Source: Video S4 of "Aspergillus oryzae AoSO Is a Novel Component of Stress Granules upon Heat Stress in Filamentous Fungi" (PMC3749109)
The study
The authors express fluorescently tagged proteins in living A. oryzae hyphae, expose the cells to various stresses, and study stress granules (cytoplasmic mRNA-protein granules). They also ask whether AoSO, the homolog of Neurospora crassa SO, has any role in them.

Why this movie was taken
It is the Aoso-deletion (ΔAoso) member of a set of live recordings, to be compared with a wild-type strain under the same heat stress. The cells express AoPab1-EGFP, a fusion of the poly(A)-binding protein used as the stress granule marker, from the amyB promoter. Conidia were grown in CD+Met medium at 30°C for 18 h, then heat-stressed (45°C for 10 min in the methods). Single panel, one greyscale confocal channel showing EGFP, 100x objective, single focal plane. 100 frames at 550 ms intervals (about 55 s in all), played at 5 frames/s. The time between heat stress and the first frame is not stated. No scale bar, clock or labels in the frames.

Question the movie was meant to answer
In a heat-stressed hypha lacking Aoso, where is the AoPab1-EGFP signal, and how does it behave over time?

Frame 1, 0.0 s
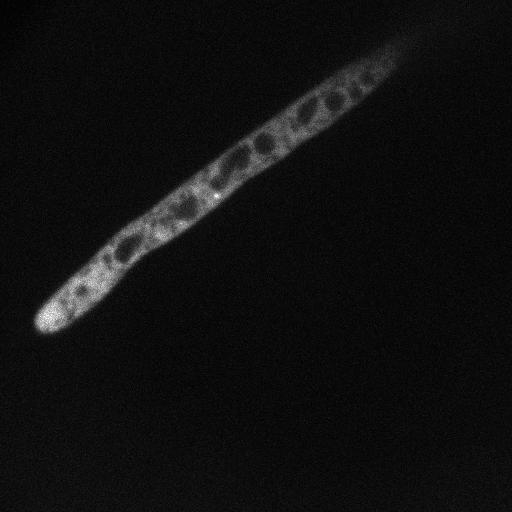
This is the end of one growing hypha, a walled tube that extends at its apex and holds many nuclei in a shared cytoplasm. AoPab1 binds the poly(A) tails of mRNAs and normally travels with them through translation, so its EGFP fusion reports where these mRNA-protein complexes, and any unbound AoPab1, are. In eukaryotes generally, heat stalls translation initiation, and the stranded mRNAs and their binding proteins can condense into stress granules, which may store transcripts until recovery. The movie asks whether this gathering occurs, and where, without AoSO, a protein whose Neurospora homolog acts in hyphal fusion and septal plugging.

This already heat-stressed hypha holds its AoPab1 as a diffuse gradient that is strongest at the apex, with no sharp focus there. The apical zone is about a fifth brighter than the densest cytoplasm just behind it, and ends at a row of small AoPab1-free compartments. Farther back AoPab1 is excluded from round or elongated compartments, probably mostly vacuoles. Nuclei are less likely near the tip, since in unstressed A. oryzae the first one generally sits at least 10 µm behind the apex (PMC7536267). One sharp focus lies near the cortex about six hyphal widths behind the tip, roughly twice as bright as its surroundings: the only clear candidate granule. So modest an apical excess could be organelle-poor cytoplasm rich in an overexpressed protein as easily as condensed stress-granule material. The hypha's fading far end probably leaves the focal plane. One frame cannot show whether either structure is stable or moving.

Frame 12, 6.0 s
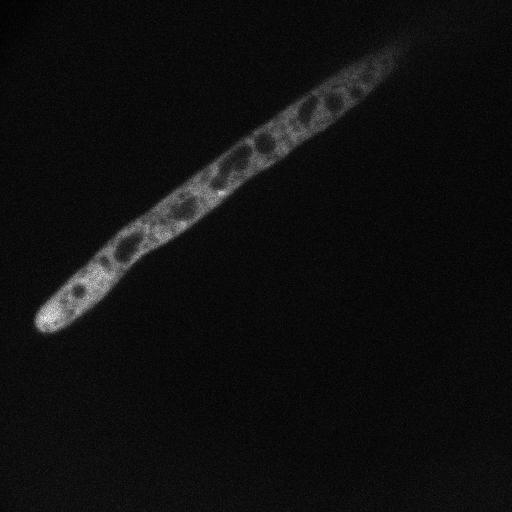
The hypha keeps AoPab1 enriched at its apex while the cytoplasm behind it stays mobile. The apical zone keeps the same excess over the neighbouring cytoplasm for these six seconds, and the row of small AoPab1-free compartments still marks its rear, so it is not a passing fluctuation. Just behind, a round AoPab1-free compartment becomes darker and sharper within three seconds, as if moving fully into the plane, whereas the large, probable vacuoles farther back hold their positions. That suggests local stirring without bulk flow.

The cortical focus also persists, which favours a real assembly over noise, and it is mobile in both directions. It jitters in place for about two seconds, hops toward the tip near 2.8 s by about a seventh of the hyphal width, then turns back and by 5.5 s has slid roughly a third of a width away from the tip along the cortex, to the flank of the elongated vacuole. A reversal within seconds fits jostling or confined diffusion better than sustained motor transport, although a brief motor-driven step cannot be excluded. It looks dimmer and drawn out there, but so is the cytoplasm beside the vacuole, and the focus remains about twice as bright as its surroundings, so it is not dissolving. The tip does not visibly advance, but six seconds is too short to judge growth.

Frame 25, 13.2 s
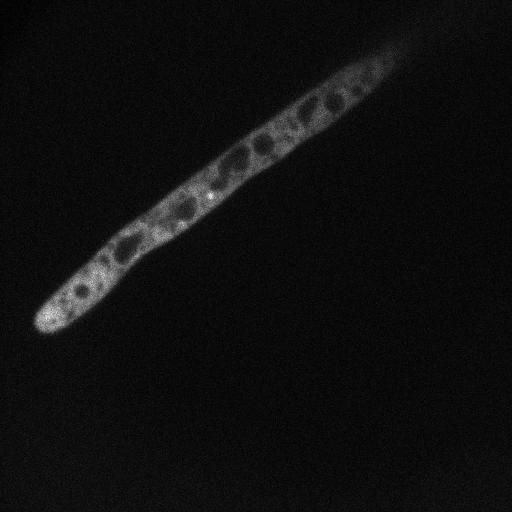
The hypha keeps its AoPab1 focus as a discrete assembly that alternates between confinement and short, abrupt moves. The focus stays against the cortex beside the elongated vacuole for about six seconds, then between 12.1 and 13.2 s shifts inward and toward the tip by about a quarter of the hyphal width, into the cytoplasm between two vacuoles, where it looks rounder and brighter. Because this step reverses the earlier slip, it argues against steady one-way transport; the brightening probably reflects a return to the focal plane more than new recruitment. The vacuole and cortex may have hemmed it in until local stirring freed it, although a brief motor-driven hop is possible.

At the apex, AoPab1 remains enriched to the same degree, and the small compartments at the rear of the zone grow more distinct. By 13 s one small AoPab1-free compartment is also visible inside the apical pool itself, near its cortex, where the signal had been nearly uniform. An organelle lying within the pool suggests that this is cytoplasm containing concentrated AoPab1 rather than one solid body.

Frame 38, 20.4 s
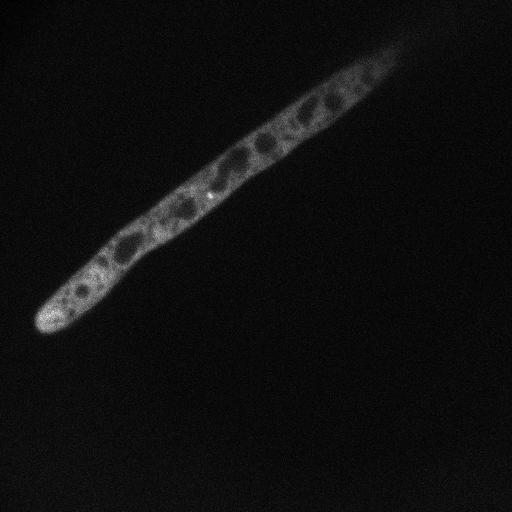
The hypha now holds its AoPab1 focus in one place: after its earlier hop, the assembly stays about seven seconds in the cytoplasm between the two vacuoles, next to the tip-facing end of the elongated one. It fades between about 14.9 and 16.0 s, brightens at 16.5 s, weakens again around 18 s and is fully bright by 20.4 s, shifting sideways by only about a tenth of the hyphal width throughout. Dissolving and re-forming at nearly the same point that quickly is unlikely; more probably a small, lasting granule bobs through the thin focal plane. Such caging fits a particle trapped among organelles or loosely tethered, and gives no sign of directed transport.

The elongated vacuole keeps its place beside the focus, with its narrower lobe joined to the main body.

At the apex, AoPab1 remains enriched as a compact cap. The small AoPab1-free compartment inside it has stayed at the same spot, and the round compartment behind the cap is likewise steady, so the apical region is quieter over these seconds than vigorous stirring would allow. The tip still shows no measurable advance.

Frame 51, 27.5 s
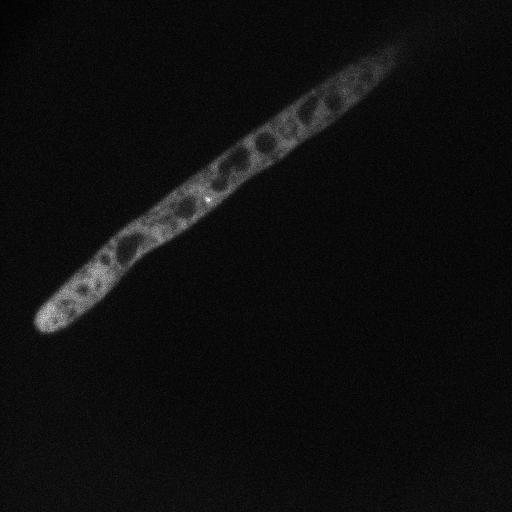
The hypha keeps its AoPab1 granule caged between the two vacuoles. It stays bright throughout these seven seconds and creeps only about a tenth of the hyphal width, away from the elongated vacuole's lobe and toward the tip and nearby cortex. That slow drift, with no abrupt hop, fits passive nudging in crowded cytoplasm, and the steadier signal supports a lasting assembly whose earlier dimming was a focus effect.

At the apex, the small AoPab1-free compartment inside the pool remains at its earlier spot, so this is a lasting organelle held within AoPab1-rich cytoplasm, not a newly arrived vesicle. A single solid condensate would be expected to exclude organelles, which weakens that reading; organelle-containing cytoplasm or loosely packed assemblies fit better. The change is behind the pool. In the last two seconds the small compartments along its rear boundary regroup, and the round compartment just behind them, steady since the opening seconds, starts to shrink in section and lose contrast. Its large vacuolar neighbour stays sharp while becoming more wedge-shaped, so the round compartment is probably leaving the plane by itself. The tip still does not measurably advance.

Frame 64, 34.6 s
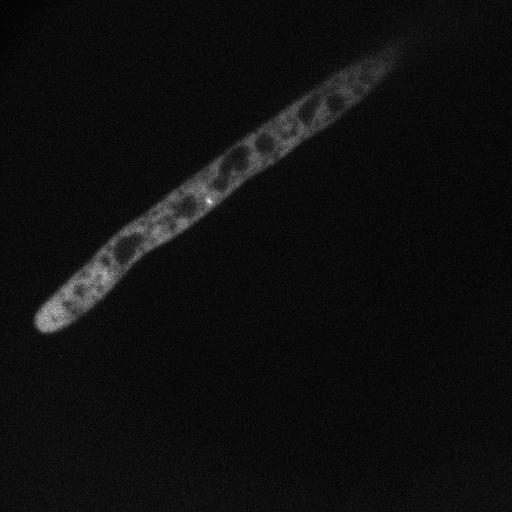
The hypha keeps both AoPab1 pools where they were. The granule stays visible in every frame and moves only a sliver closer to the cortex, so it has now been caged between the same two vacuoles for about 20 seconds. No second comparable focus appears in this plane, so there is no sign of new granules forming or feeding into it. A lasting, loosely confined assembly remains the best reading.

The main change lies just behind the apical pool. The round AoPab1-free compartment there fades steadily from about 28 s and by about 34 s is only a faint, blurred patch. The large vacuole behind it stays sharp, so the whole cell has not gone out of focus; the compartment has probably moved out of the plane or been reshaped. The smaller compartments at the rear boundary of the pool merge into a diffuse dark band and separate again, without streaming in one direction. By contrast, the single small compartment inside the pool keeps its place, so the apical cytoplasm is calmer than the zone behind it. The elongated vacuole's lobe, which looks nearly pinched off at 29.7 s, is broadly continuous with its body a second later: reversible reshaping or tilt, not fission. The tip still does not advance measurably.

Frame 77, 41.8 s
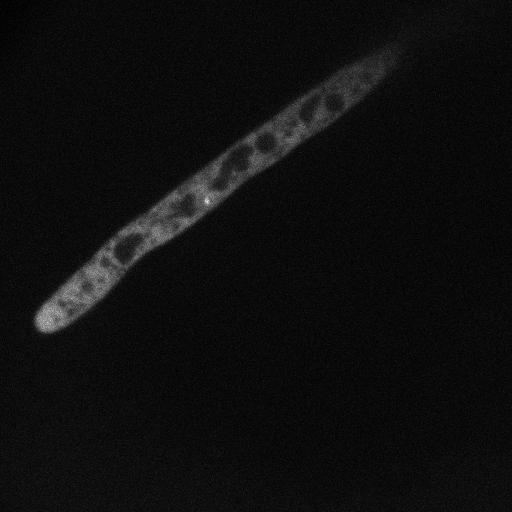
The hypha holds both AoPab1 pools, with no sign of disassembly. The granule stays visible throughout and creeps a further twentieth of the hyphal width or so toward the tip-side vacuole. It has now spent about 28 seconds in the same pocket, but it is not simply rattling there: apart from brief jitter, its small shifts along the hypha have added up in one direction, about a fifth of a hyphal width toward the tip, so that it has gone from beside the elongated vacuole's lobe to nearer the tip-side vacuole. The neighbouring vacuoles have moved far less. So slow a creep, under a hundredth of a hyphal width per second, is far from sustained motor-driven transport, but a weak bias from local flow or a shifting tether is as plausible as random jostling. No second comparable focus appears, and nothing visibly merges with it.

Behind the apical pool, the round AoPab1-free compartment is almost lost around 36-40 s, and near 42 s a similar one sharpens slightly aside from the old site, probably the same organelle returning to the plane. The small compartment within the pool stays put, and apical enrichment outlasts the rearrangement behind it.

In this cell, then, a diffuse apical excess of AoPab1 and one subapical granule persist without AoSO. Whether its loss changes the number, size, position or mobility of granules needs the wild-type recording.

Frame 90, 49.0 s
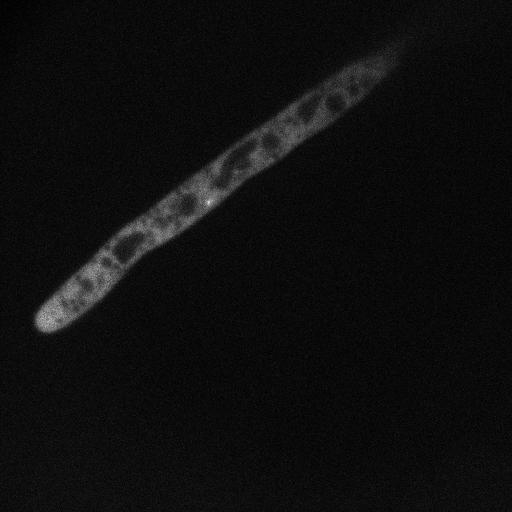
The hypha keeps its AoPab1 granule in the same pocket, now for about 35 seconds. The granule is visible in every frame, edges a little farther toward the tip-side vacuole until about 43 s, then by 48 s slips back by about a twentieth of the hyphal width. So the slow tipward creep has stopped short of that vacuole and partly reversed, as expected if the organelles on either side limit its range, and not as expected of sustained transport. It ends somewhat dimmer, by more than bleaching of the whole hypha explains, but similar dips have reversed before, so this is not evidence of dissolution.

The organelles forming the cage stay flexible. The tip-side vacuole rounds up from its irregular outline, and several small AoPab1-free compartments become distinct between it and the large subapical vacuole. The elongated vacuole's lobe narrows to a neck near 45.1 s, then rejoins the body within a second, again favouring reshaping or tilt over fission. Behind the apical pool the round compartment is distinct again, and the small ones along the pool's rear boundary separate into a cluster, so these organelles survived their disappearance from the plane. Apical AoPab1 enrichment persists, and the tip still shows no measurable advance.

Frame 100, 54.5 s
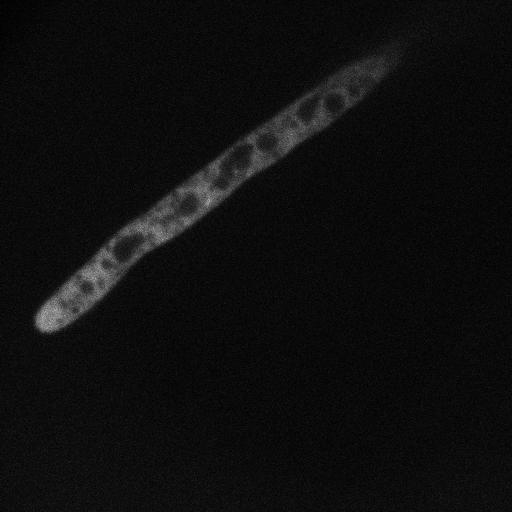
The hypha ends the recording with AoPab1 still enriched at its apex, while its granule fades without leaving the pocket between the two vacuoles. The granule stays distinct until about 50.6 s, then within a second loses about a fifth of its brightness and remains only a faint, slightly drawn-out spot. The surrounding cytoplasm dims only a few percent, so bleaching is an unlikely cause. The whole cell has not lost focus either, because the elongated and large subapical vacuoles stay as sharp as before; only the edge of the tip-side vacuole next to the granule softens a little. A small local tilt that carries the granule out of the plane is therefore plausible. The dip near 15 s was just as deep and recovered, but this one is not seen to, so partial disassembly remains possible.

Organelles keep regrouping behind the extreme tip, which stays bright without measurable advance. Over 55 seconds, this ΔAoso cell therefore maintains a stable, diffuse apical excess of AoPab1 with mobile organelles behind it. That shows such enrichment can persist without AoSO; whether heat caused it, and whether AoSO alters it, requires the unstressed and wild-type comparisons.

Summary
AoPab1 binds mRNA poly(A) tails, so its EGFP fusion reports where mRNA-protein complexes, and any unbound AoPab1, lie in this heat-stressed ΔAoso hypha. From 0 to 54.5 s AoPab1 formed a diffuse gradient highest at the apex, about a fifth above the densest cytoplasm just behind it, with no sharp focus at the tip. Probable vacuoles excluded it. One sharp granule lay about six hyphal widths behind the tip. It hopped tipward at 2.8 s, slid back along the cortex by 5.5 s, hopped inward and tipward at 12.1-13.2 s, then stayed between two vacuoles, creeping about a fifth of a hyphal width toward the tip by 42 s before slipping partly back. It dimmed and recovered near 15-18 s, then faded after 50.6 s, through local defocus or partial disassembly. Behind the apical pool, a round AoPab1-free compartment faded at 27-38 s and one returned by about 42 s, while a small one inside the pool kept its place from 13 s. Overall signal fell by about a quarter, probably by bleaching, without removing the apical enrichment. That enrichment is therefore a standing feature, but its material state is unresolved.

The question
The movie answers this partly. The apical excess of AoPab1-EGFP is present at 0.0, 27.5 and 54.5 s, and is diffuse. The only clear granule is subapical, distinct at 0.0, 13.2, 27.5 and 41.8 s and faint at 54.5 s; it makes short reversing steps and a slow creep, without sustained transport or visible fusion. In the paper's wild-type recording under heat, a compact focus more than twice as bright as the hypha's average sits at the extreme tip and stays within about a tenth of a hyphal width for 55 s; the cytoplasm there also brightens toward the tip. So a diffuse apical excess is not special to the mutant, whereas the compact tip granule is missing from this mutant's plane. That suggests AoSO may help place or hold heat granules at the tip, without being essential for a granule to exist. One hypha per strain, in one focal plane, cannot establish this, nor show whether heat caused either structure. Counts over many cells, unstressed cells and an Aoso-restored strain are needed.

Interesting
1. An AoPab1-free compartment persists inside the apical pool from 13 s, so the pool is probably cytoplasm or many small assemblies rather than one condensate. In unstressed A. oryzae, actin mRNA concentrates at the nucleus-free tip (PMC7536267), so tip-localized mRNA may contribute. Moderate confidence. Photobleach half of the pool, and compare with free fluorescent protein, a second granule marker and actin mRNA, with and without cycloheximide, which should dissolve granules that depend on mRNA released from polysomes.

2. The granule hops in the first 13 s, then lingers between vacuoles and drifts slowly across the gap (13.2-50.6 s). Vacuoles may cage it, or a tether may hold it. The confinement is clear, its cause uncertain. Track many granules in 3D with a vacuolar membrane dye, and disrupt actin or microtubules.

3. The tip does not measurably advance in 55 s. Heat may have paused growth, with AoPab1 collecting as apical organization changes; slow growth or imaging stress could look the same. Low to moderate confidence. Follow growth, a Spitzenkörper marker and AoPab1 for tens of minutes before, during and after heat, with unheated controls under identical illumination.

